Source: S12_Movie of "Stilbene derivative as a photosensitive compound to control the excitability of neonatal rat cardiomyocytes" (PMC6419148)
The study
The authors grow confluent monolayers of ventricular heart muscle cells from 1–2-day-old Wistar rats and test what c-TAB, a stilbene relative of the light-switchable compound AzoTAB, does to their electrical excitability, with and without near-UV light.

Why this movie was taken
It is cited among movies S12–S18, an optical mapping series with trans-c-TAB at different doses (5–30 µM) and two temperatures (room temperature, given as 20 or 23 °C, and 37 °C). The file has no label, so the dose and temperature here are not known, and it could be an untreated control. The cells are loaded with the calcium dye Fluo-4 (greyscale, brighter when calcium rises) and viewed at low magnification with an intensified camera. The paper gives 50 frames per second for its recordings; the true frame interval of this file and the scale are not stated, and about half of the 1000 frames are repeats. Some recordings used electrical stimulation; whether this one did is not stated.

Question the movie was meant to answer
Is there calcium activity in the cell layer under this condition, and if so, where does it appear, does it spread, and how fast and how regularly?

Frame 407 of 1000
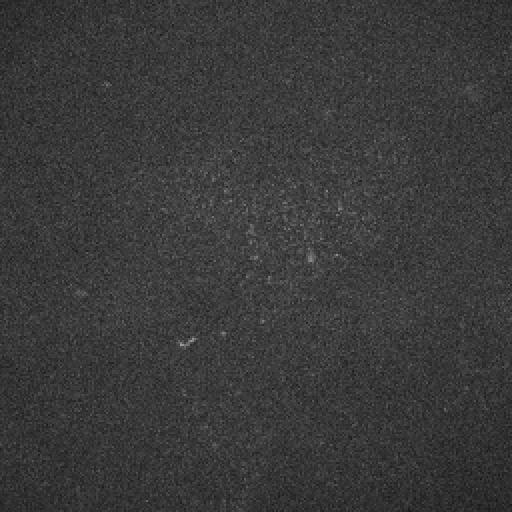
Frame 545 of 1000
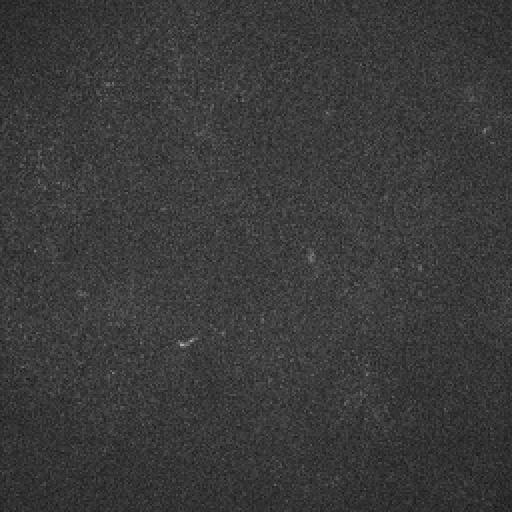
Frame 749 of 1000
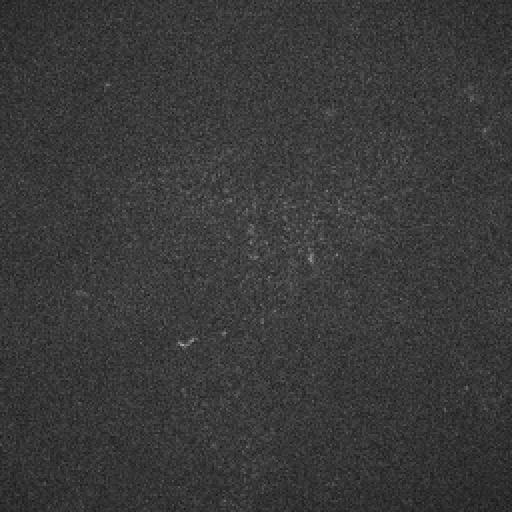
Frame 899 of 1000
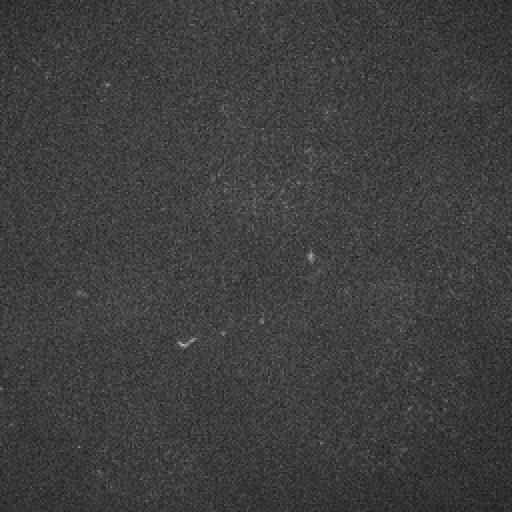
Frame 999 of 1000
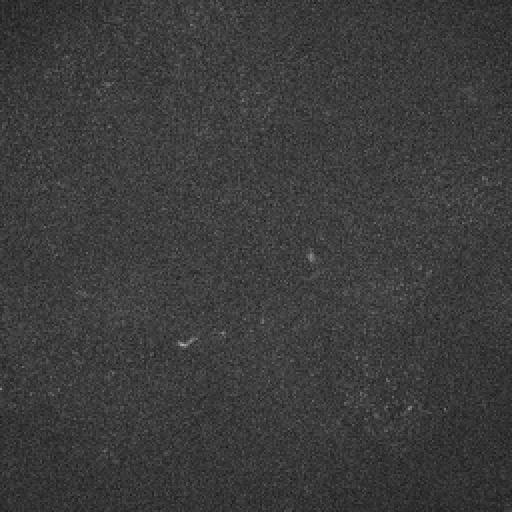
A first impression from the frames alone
The right margin jumps forward in phase, so its 2:1 lock with the centre is not rigid. Seen: until about frame 685 the upper margin lights with the centre on alternate beats (frames 115, 229, 343, 457, 571, 685) and its lower part about 28 frames later (143, 257, 371, 485, 599, 713). After that the phase changes. The lower band is already lit at 799, with the centre, and again at 913. The upper margin is lit at 884, before the central beat near 900, and at 999, when the centre is dim. A bright cell at the upper end of the margin is lit in the sampled frames 428, 542, 656, 749, 856 and 970, so one cycle appears to be near 90-95 frames in place of about 114. This qualifies my earlier wording that the 2:1 pattern is stable and certain. Inference: the margin cells can recover in well under two central cycles, so recovery time alone may not set the 2:1 ratio. The advance comes close to the first short central interval (53 frames, near 749). It could be a shorter entry delay, a change in which front captures the margin, or a weakly entrained source resetting.

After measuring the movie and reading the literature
Slow edge strip drifts against faster neighbouring rhythm
In one untreated sheet of rat heart cells, a strip at the right edge fires about once for every two beats of the faster tissue beside it, but its timing creeps earlier through the movie, most visibly over the last two or three of its nine waves.

First, what went against the finding. The margin does not hold a rigid lock and then jump. At its top entrance the phase has moved by wave 5, long before frame 656, and a smooth curve fits all three tested rows better than a step. The clear 90-frame cycle is one of eight at that level, followed by the longest, 121. One late interval, 96, is measured across a field-wide brightening at 853-873; the correction moved margin times by more than 4 frames in 2 of 23 injected tests. Tests of stable reentry and of slowing in partly recovered tissue came out negative and mixed.

What is seen: most of the sheet repeats every ~57 file frames, while a strip along the right edge repeats about every 110, across a sharp border. About nine margin waves accompany 17 centre beats. Each is a slow wave, mostly from top to bottom. In the mid margin the intervals run 105, 115, 114, 113, 111, 104, 96, 115, and phase moves from ~0.9 to 0.48 beat. Some of this shortening is shared by the centre. Border and left tissue keep steady phase, so the rest belongs to the strip.

The wave's direction in the upper strip turns over several beats, then returns. In S12 one wave of nine runs sideways out of the border, at ~763-775. S13 shows a similar turn and return, with short intervals of 102, 104 and 100.

What is inferred: the strip recovers or conducts less well than its neighbour and so answers about every second beat, with the arriving path shifting. A slow source outside the frame remains possible (0.3). Recovery could still set the ratio, because ~90 frames exceeds one fast cycle; neither refractory time nor voltage was measured.

Scope: one sheet. The 2:1 strip appears in S13 and S14, 2 of 5 other movies, and the late short run in S13 only, 1 of 5. S15 and S16 were too sparse and S1 is another culture.

The supplement names S12 as the clear-culture control at 37°C. The text passages and Figure 5 report speed only. A speed read in this control would depend on where the line is placed; that is inference. The nearest opened paper, PMC4452796, shows spontaneous reentry with local slow conduction, but no 2:1 strip in the passages read. This is a new instance of a familiar kind of border block.

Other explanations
1. A separate slow source or loop outside the frame, weakly coupled. For: top entry period ~109 against ~113 for two centre beats; early drift. Against: near-2 ratio in three movies with different fast periods. Source not in view, so not testable. 0.3.
2. Only the faster late centre rhythm. For: centre double interval falls to ~110 and ~105. Against: margin falls further (104, 96) and phase in beats moves. 0.05.
3. Brightening at 853-873 produced the shift. Against: 90 and 104 intervals end at 728 and 776; S13 repeats short intervals without a brightening in its mean trace. For: correction can fail in 2 of 23 injected cases, so the 96 interval may be partly affected. 0.06.
4. A shock exciting all cells at ~859. Against: lower right fires on schedule at 829 and 882. 0.02.
5. Frame repeats or temporal averaging (noise correlation 0.54 at lag 1). Against: would delay all regions alike. 0.02.

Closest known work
Nearest opened: PMC4452796 (passages), spontaneous reentry with local slow conduction in neonatal rat cardiomyocyte sheets, stable 255 ms period. Same cells, calcium mapping and regional slow conduction; passages read show no 2:1 region and no phase slip.
PMC11351629 (passages): Fluo-4 mapping of neonatal rat sheets, spiral waves from local heterogeneity under low osmolality. Same dye and cells; different treatment, no 2:1 strip in passages read.
PMC5644204 (passages): regional conduction slowing in co-cultures; no such timing in passages read.
Search results only, not opened: PMC6438583, PMC10154624, PMC9292734, PMC4850202.
From general knowledge: 2:1 and Wenckebach-type block at borders of fast and slow tissue is textbook. Left as new: only this instance, a slipping phase with turning wave direction at an average 2:1 ratio, in one sheet. Seven searches do not prove absence.

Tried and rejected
Automatic peaks gave spurious margin beats; guided windows replaced them. Raw mid margin seemed to fire at 859 and 899; correction removed the 859 beat. I first took the brightening for a synchronous excitation; wave timing rejected it. A first injection test was circular, because the injected shape lay within the fitted background; it was redone with the real map. My earlier wording that top and side waves alternate is withdrawn: sideways capture is clear in 1 of 9. Slowing of early waves is not general (S13 against). A stable rotor was not found. Rows upstream of the top entry were too noisy. S14 lower rows could not be tracked, and its entry drifts the other way on most beats (+2.04 to +2.12 per wave, with noisy peaks). S15 gave no usable 2:1 test.

